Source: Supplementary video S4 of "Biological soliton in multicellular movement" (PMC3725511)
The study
The authors film starved amoebae of mutants isolated earlier as lacking all chemotactic activity, which cannot carry out the usual chemotaxis-dependent aggregation. They ask what collective movement these cells still show, and test the roles of cAMP signalling and cell adhesion.

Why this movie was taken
After using up their bacterial food (Klebsiella aerogenes), cells of mutant KI-5 form arc-shaped multicellular structures on the agar surface. This movie follows two such structures, seen here as two roughly vertical raised bands, over a period when they come together. It is a single panel without fluorescent markers; relief and shading show the surface of the cell layer. According to the methods, the mutants were grown on 1/3 SM agar plates and filmed at 21°C with a digital stereomicroscope. Recorded over 180 min, 181 frames, so about 1 min per frame. No clock or scale bar is printed; the exact time after food exhaustion is not stated.

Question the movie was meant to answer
How do the two structures move, and what happens to their shape, direction and speed when they meet?

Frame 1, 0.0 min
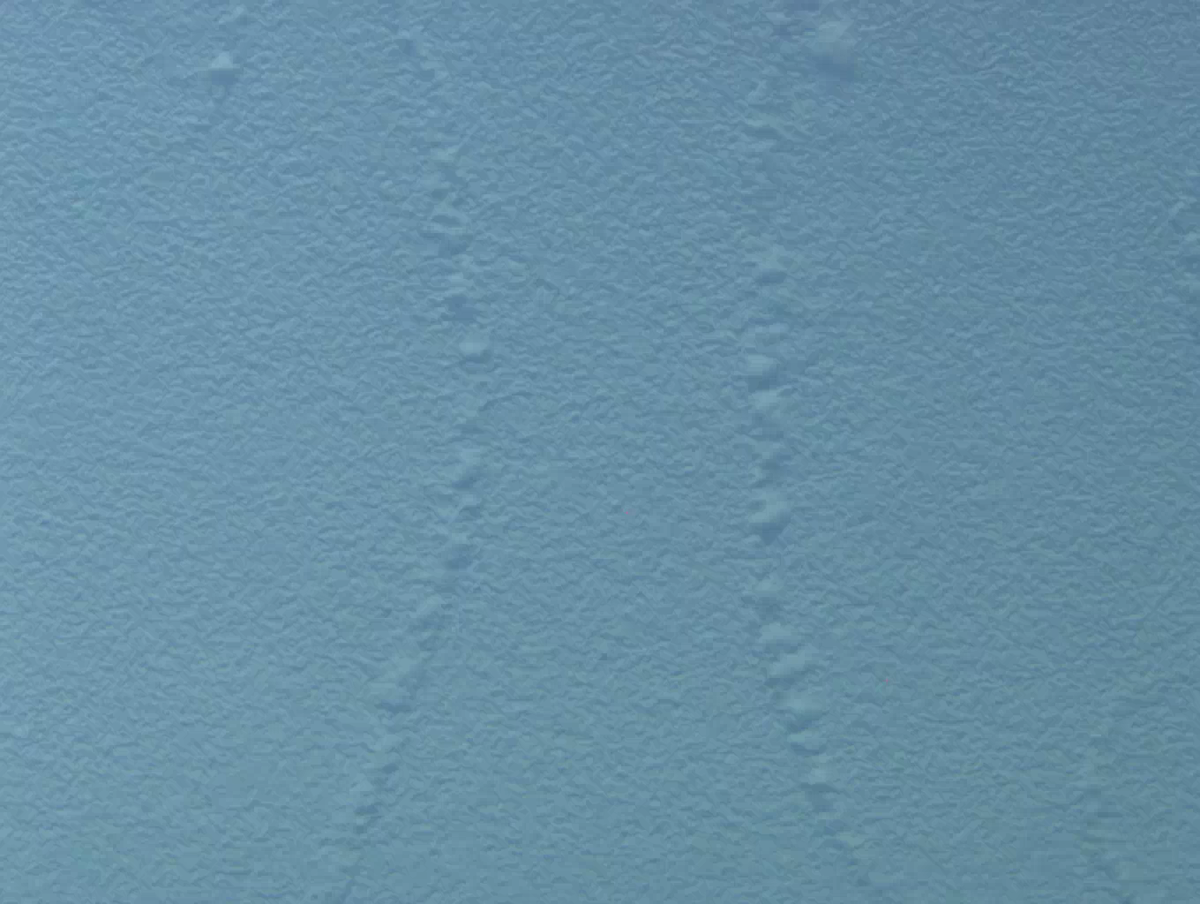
Starved *Dictyostelium* amoebae normally turn from solitary feeders into a collective. Cells release and relay pulses of cAMP, crawl up the gradient by extending actin-rich pseudopods, and stick together in streams that end in mounds and fruiting bodies. KI-5 cells were isolated as lacking chemotaxis, so this route should be closed to them. The experiment probes what order remains when cells can still crawl and touch but cannot follow a diffusible attractant; contact and adhesion between neighbours are the obvious candidates.

Here the bacteria are gone and the amoebae cover the agar as a finely rough, probably near-continuous layer, with no radial streams or central mounds of the usual kind. Within this layer cells have gathered into two long, narrow bands. Each is a chain of small raised lumps, which suggests that cells are locally piled up or packed more tightly rather than forming one smooth ridge. Both bands bow gently toward each other, closest along their middle stretches and diverging at one end. If the convex side leads, as in many travelling fronts, they are probably heading toward each other, but a single frame cannot show movement. It also cannot show whether the same cells stay in a band or pass through it.

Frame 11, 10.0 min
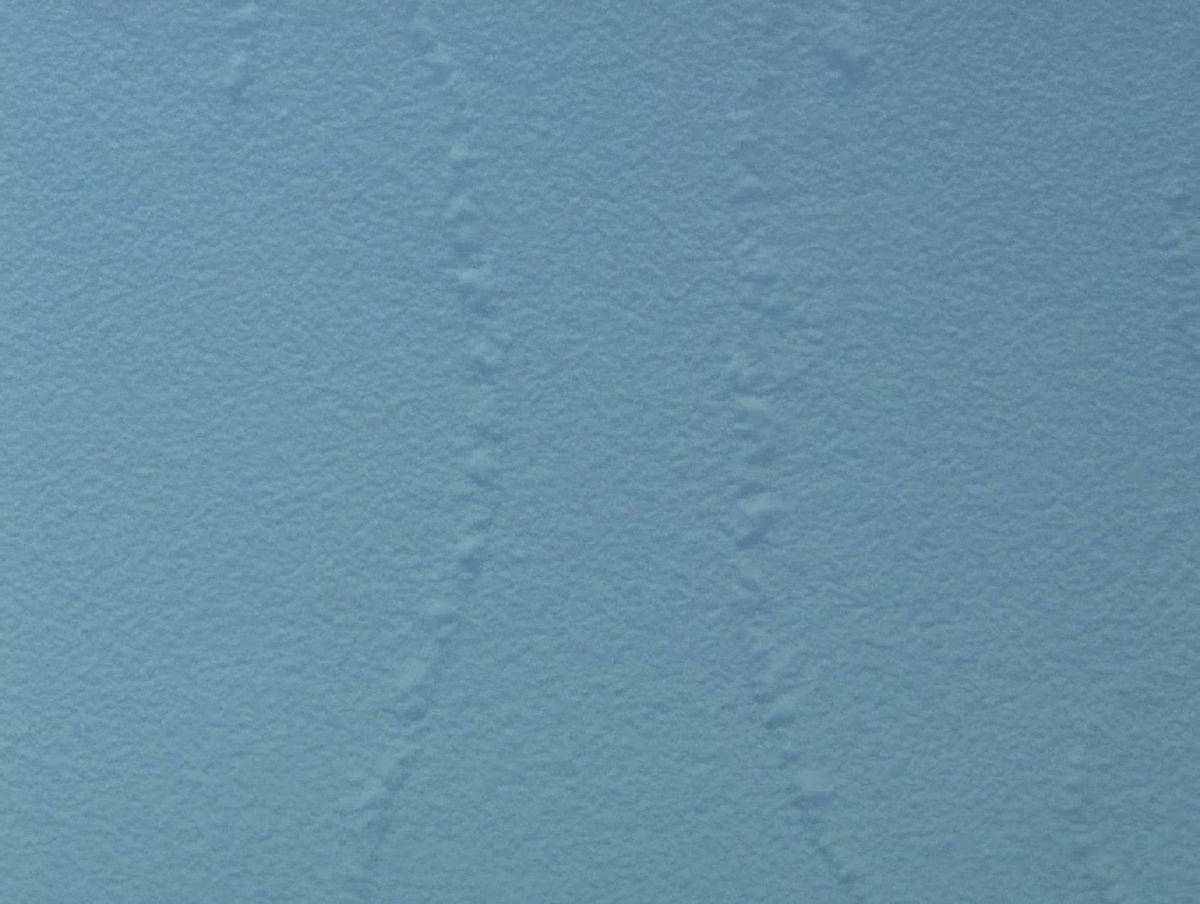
The two bands are travelling toward each other, convex sides leading, which supports the earlier guess. Both advance slowly and at roughly similar rates, closing about a tenth of the gap at its narrowest. Opposite motion rules out simple drift of the plate. Fainter bands behind the right-hand one advance the same way it does, so each band has its own heading rather than the whole layer flowing in one direction.

Several lumps can be followed as they move forward with their band, while others reshape or fade, especially in the upper part of the right band. This fits cells crawling together as adherent clusters, with neighbours probably passing direction to one another through contact, although cells could still join and leave. Mutual attraction is not needed to explain the approach: it has not clearly quickened as the gap narrowed, and two bands simply on opposing courses would look the same.

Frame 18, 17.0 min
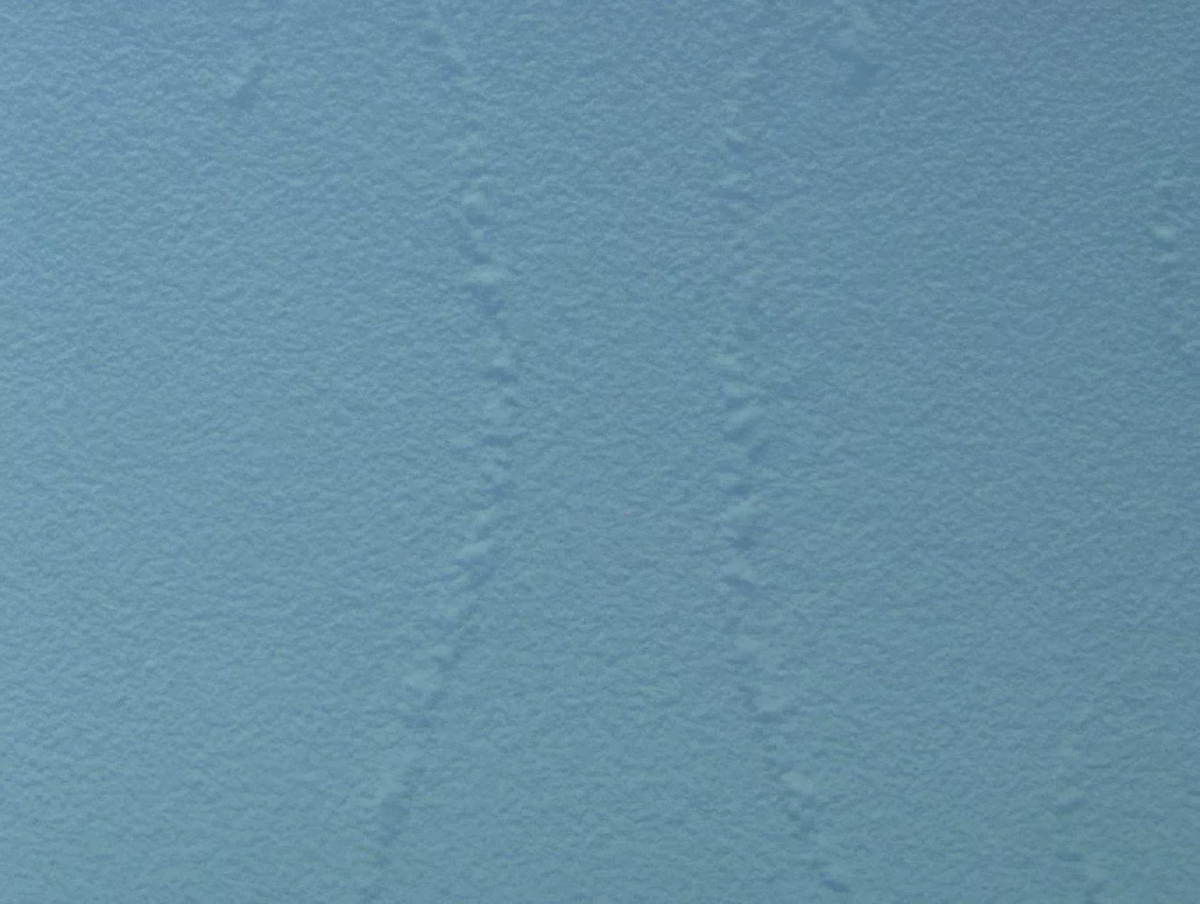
Both bands keep crawling toward each other at about the same slow pace as before, taking roughly another tenth off the gap. The approach is still not quickening as they near, so each band seems to be holding its own heading rather than sensing the other. That is what one would expect of cells unable to follow a diffusible attractant, though a weak pull cannot be excluded. The fainter bands behind the right-hand one edge forward with it.

Within each band, many lumps keep their order along the line while moving forward, but their sizes change: one in the middle of the right band grows as a larger one below it shrinks. Probably cells are exchanged between neighbouring clusters, or clusters loosen and repack, while contact keeps the front together. The carpet looks equally rough ahead of and behind each front, so the bands do not visibly sweep up all the cells they cross. Some may be overrun, or join briefly and drop out; single cells are not resolved here.

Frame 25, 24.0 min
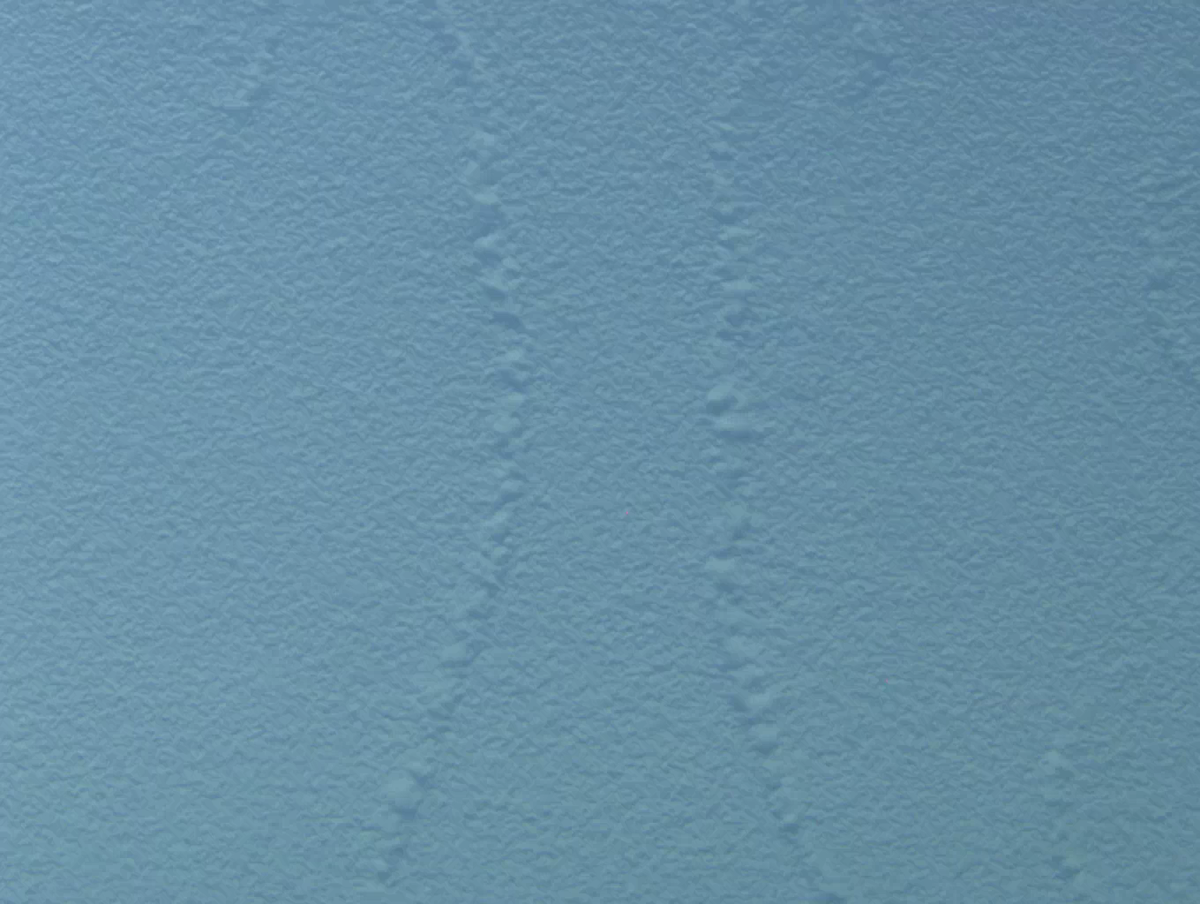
The amoebae keep both bands on course, the facing fronts taking roughly another tenth off the narrowest gap with no clear quickening or turning. Continued steadiness at closer range still favours each band keeping its own heading, and makes any strong long-range attraction between them less likely.

The clearest change is within the right band. Its upper stretch, patchy before, is now a more continuous chain of distinct lumps, so cells have probably repacked there or been gathered from the surrounding layer; taller piles need not mean more cells. In its middle, a cluster has grown and pushed slightly ahead of the neighbour just below it, yet the two remain next to each other. Such uneven progress without the front breaking apart suggests that clusters move partly independently while adhesion, or cells passing between them, holds the line together. The bands have not touched, so this reorganisation is not a result of their meeting.

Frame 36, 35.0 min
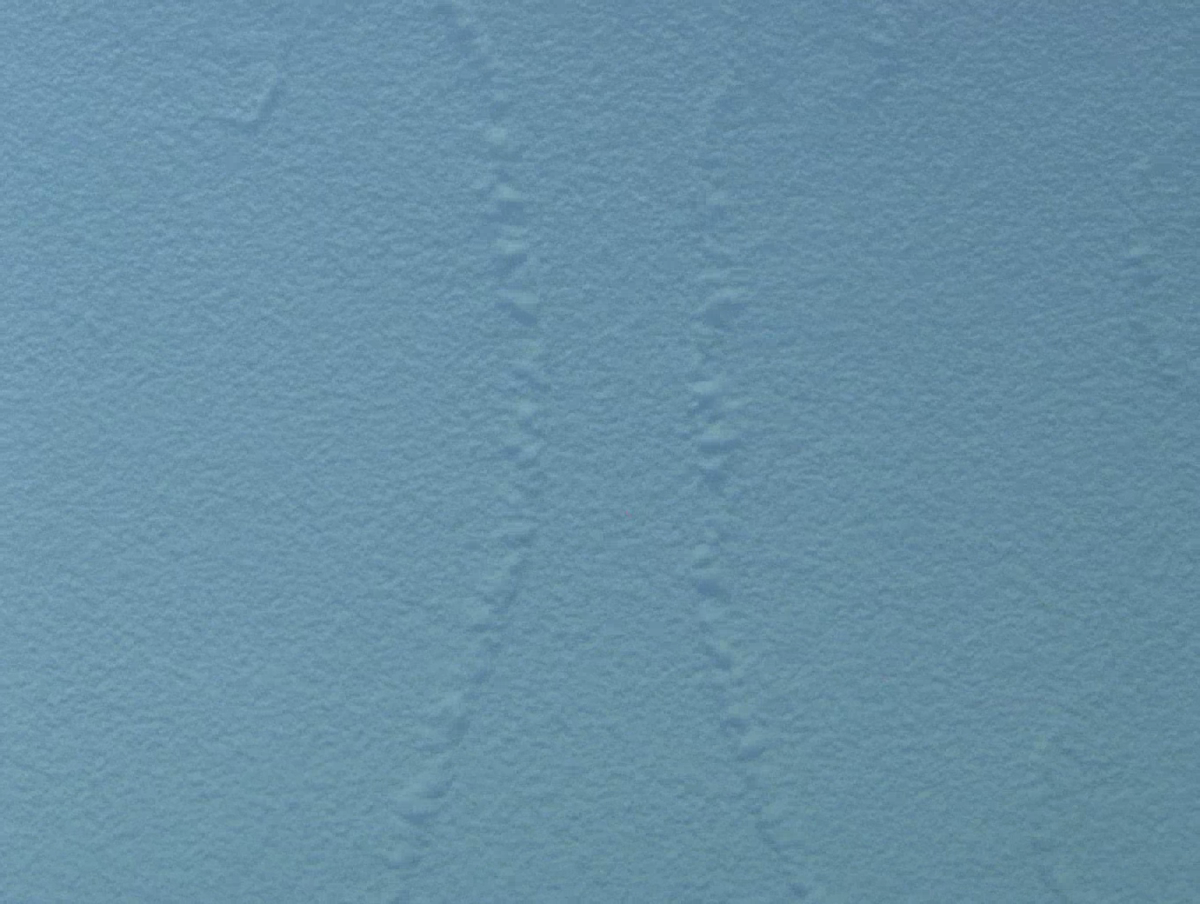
The amoebae in both bands keep crawling at their earlier pace, closing roughly a sixth of the narrowest gap over this longer interval. Neither front speeds up, stalls or turns as the other nears, so there is still no sign that one senses the other at a distance. The fainter band at the far right also advances in the same direction as the front ahead of it.

Cells go on rearranging along each line. In the middle of the right band, the cluster that had pushed ahead and its neighbours are now a tight stack of several lumps, while the upper stretch has become sparser again. The continuity noted there at 24 min was therefore temporary rather than a lasting build-up. The upper left band now shows more distinct, separated lumps. Adherent cells are probably repeatedly bunching and loosening, perhaps moving between clusters, while contact preserves the shared heading; changing pile height alone could look similar.

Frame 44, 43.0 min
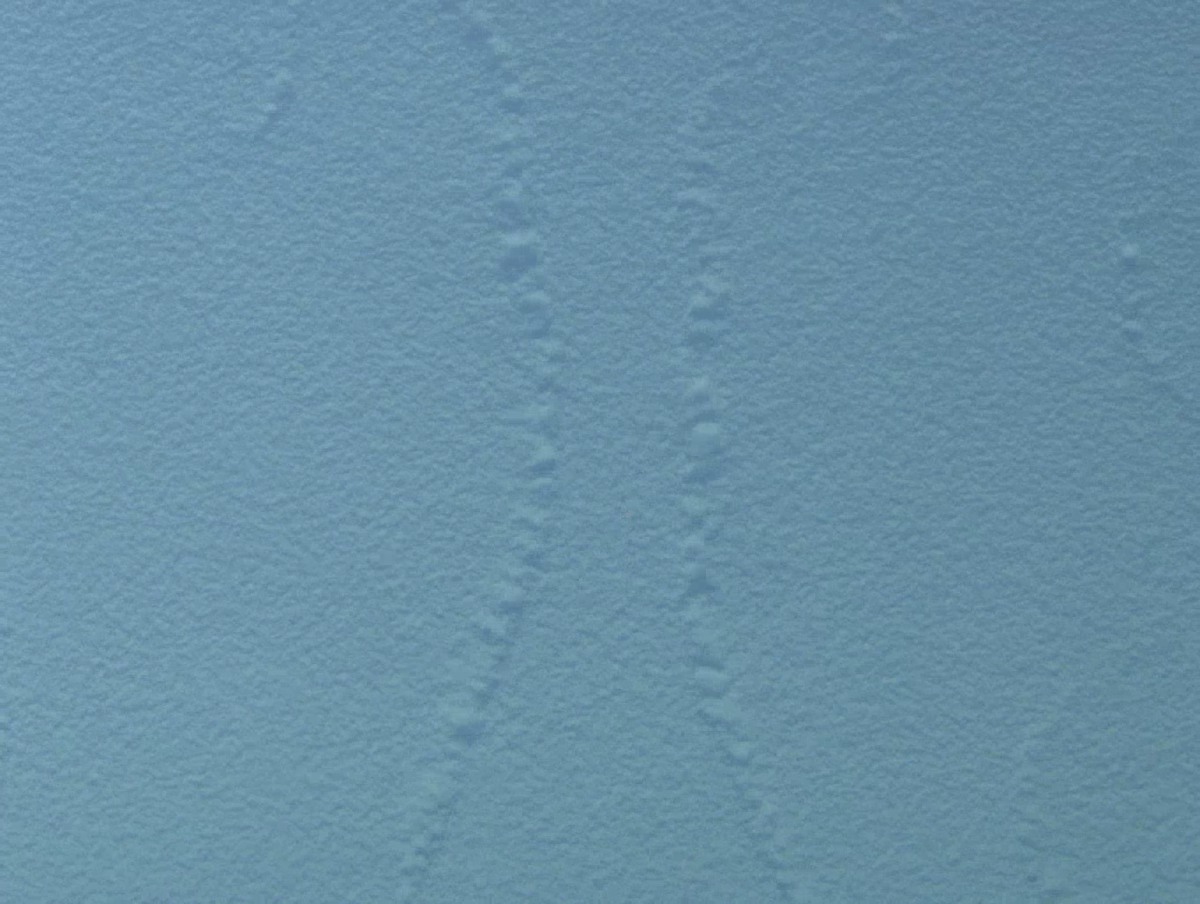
The amoebae in both bands keep crawling on opposing headings, taking roughly a sixth off the narrowest gap. A steady pace would take a growing share of a shrinking gap, so this does not show attraction, although slight quickening cannot be excluded. The facing fronts are still apart, and neither visibly turns or stalls.

Cells continue to repack along the lines. In the middle of the right band, the tight stack has given way to fewer, broader lumps, one conspicuously rounded, probably because neighbouring clusters coalesced. Its upper stretch, sparse at 35 min, is beaded again. In the lower left band a compact cluster persists while the larger lump farther down breaks into smaller ones. The headings outlast individual clusters, so direction seems to belong to the band as a whole, probably maintained by contact between cells.

Behind the left band, a short hooked structure has lost one arm and become a few lumps. Small groups may hold a front less stably, though its cells could simply have flattened into the carpet.

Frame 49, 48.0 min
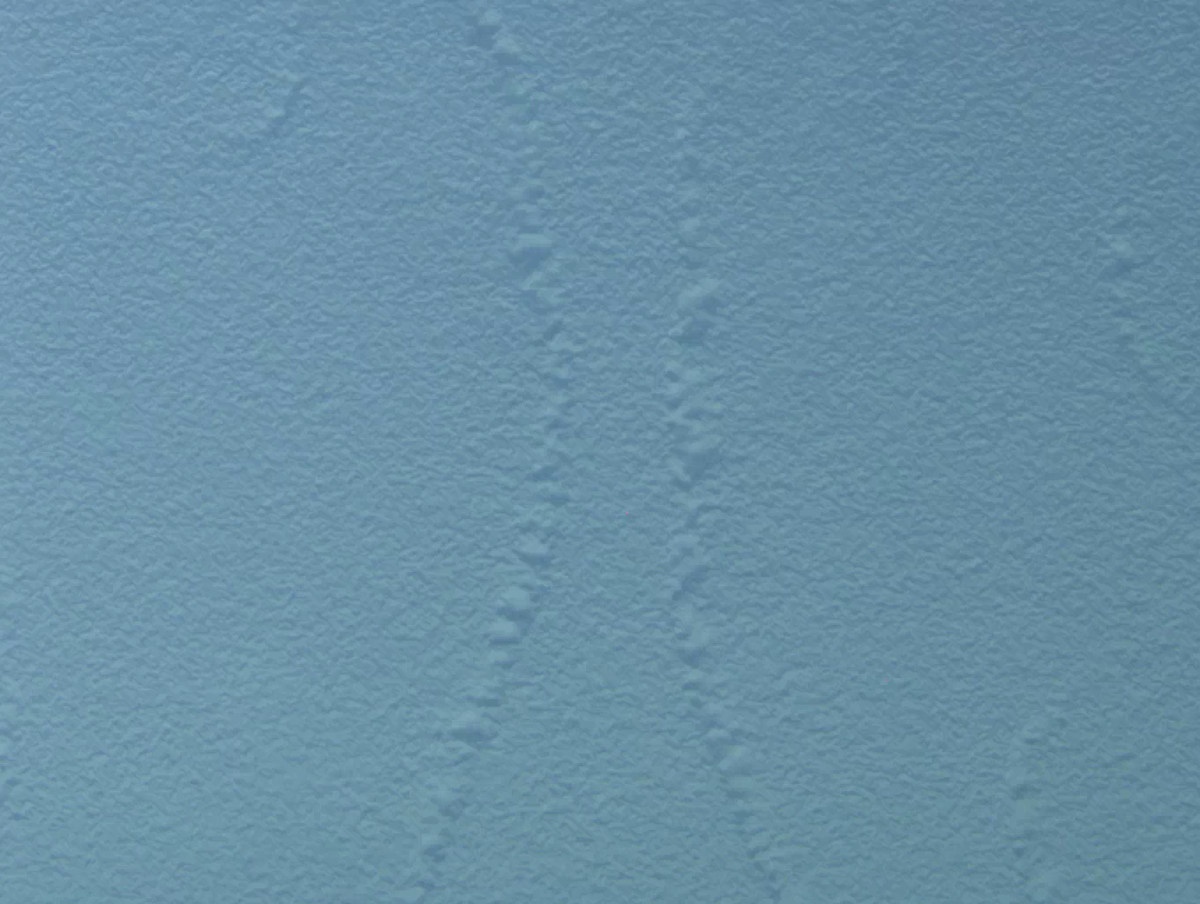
The amoebae in both bands keep their opposing headings, closing roughly an eighth of the narrowest gap without touching. The fainter band at the far right, with no opposing front close ahead of it, advances about as far as the facing right band. That is a useful comparison: a nearby partner does not obviously speed a front up, so steady movement still explains the approach without attraction.

Cells again repack while moving. In the middle of the right band, the rounded lump has broken into smaller, irregular ones, so that coalescence was short-lived. In the lower left band, small piles have become a row of distinct lumps, probably as adherent neighbours bunch together.

Behind the left band, the remnant of the hooked structure persists as a short, thin arc and advances in that band's direction, which weakens my suggestion that small groups lose their front easily. Behind the right band, a faint lower arc has become more distinct, probably as cells gather or pile up there.

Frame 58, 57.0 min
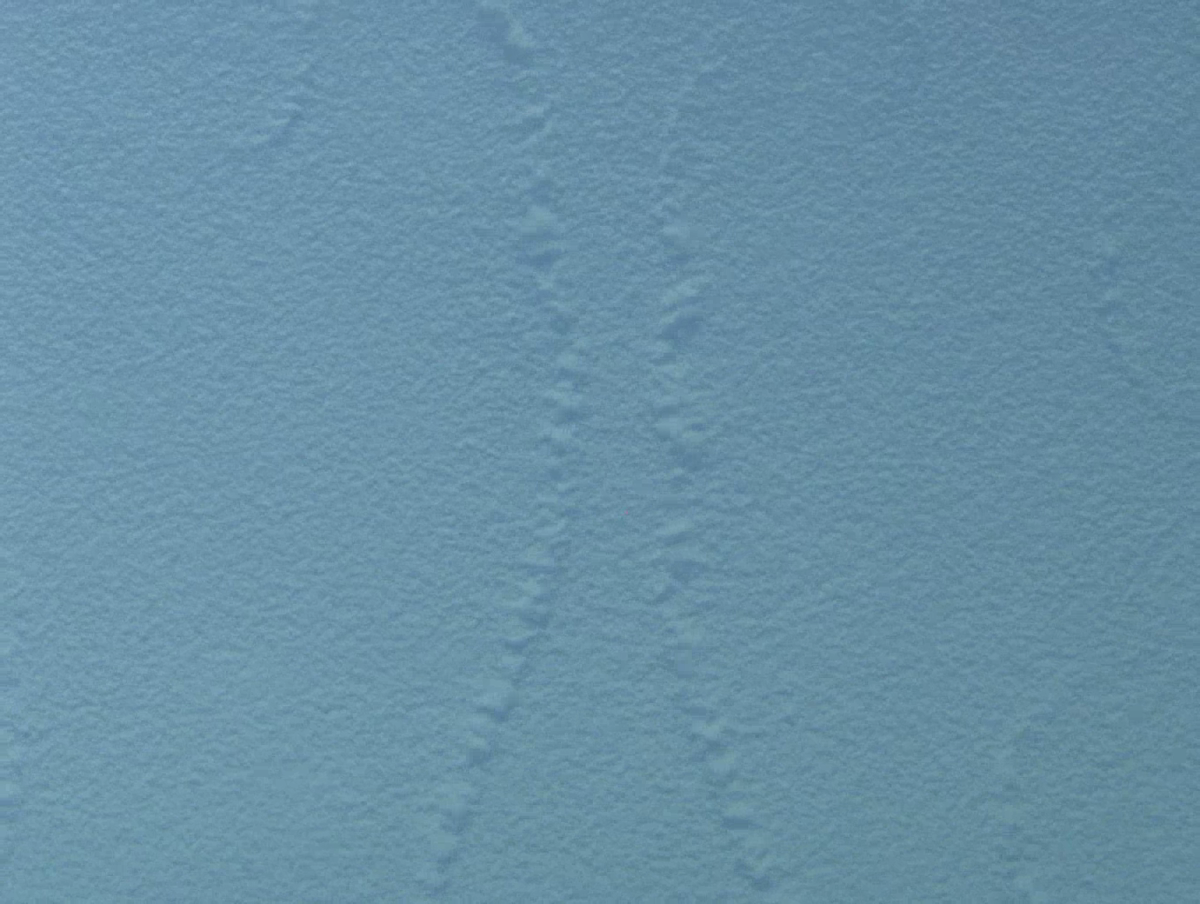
The amoebae in both bands keep crawling on their opposing headings and have closed roughly a quarter to a third of the narrowest gap, still without touching. That larger share mostly reflects how little gap was left: the right front moved about as far as the fainter band behind it, so a nearby partner still brings no clear extra speed, turn or stall.

Cells have repacked differently in the two fronts. In the lower left band, separate lumps have become a closely spaced row with an almost continuous leading edge, probably because adherent neighbours have bridged the spaces between piles. In the lower right band the line has thinned, leaving a flat stretch between lumps, yet the pieces on either side advance together. Either a low, unresolved sheet of cells still links them, or each piece keeps its own heading.

The lower arc behind the right band has faded again while moving forward, so its earlier sharpening was temporary piling.

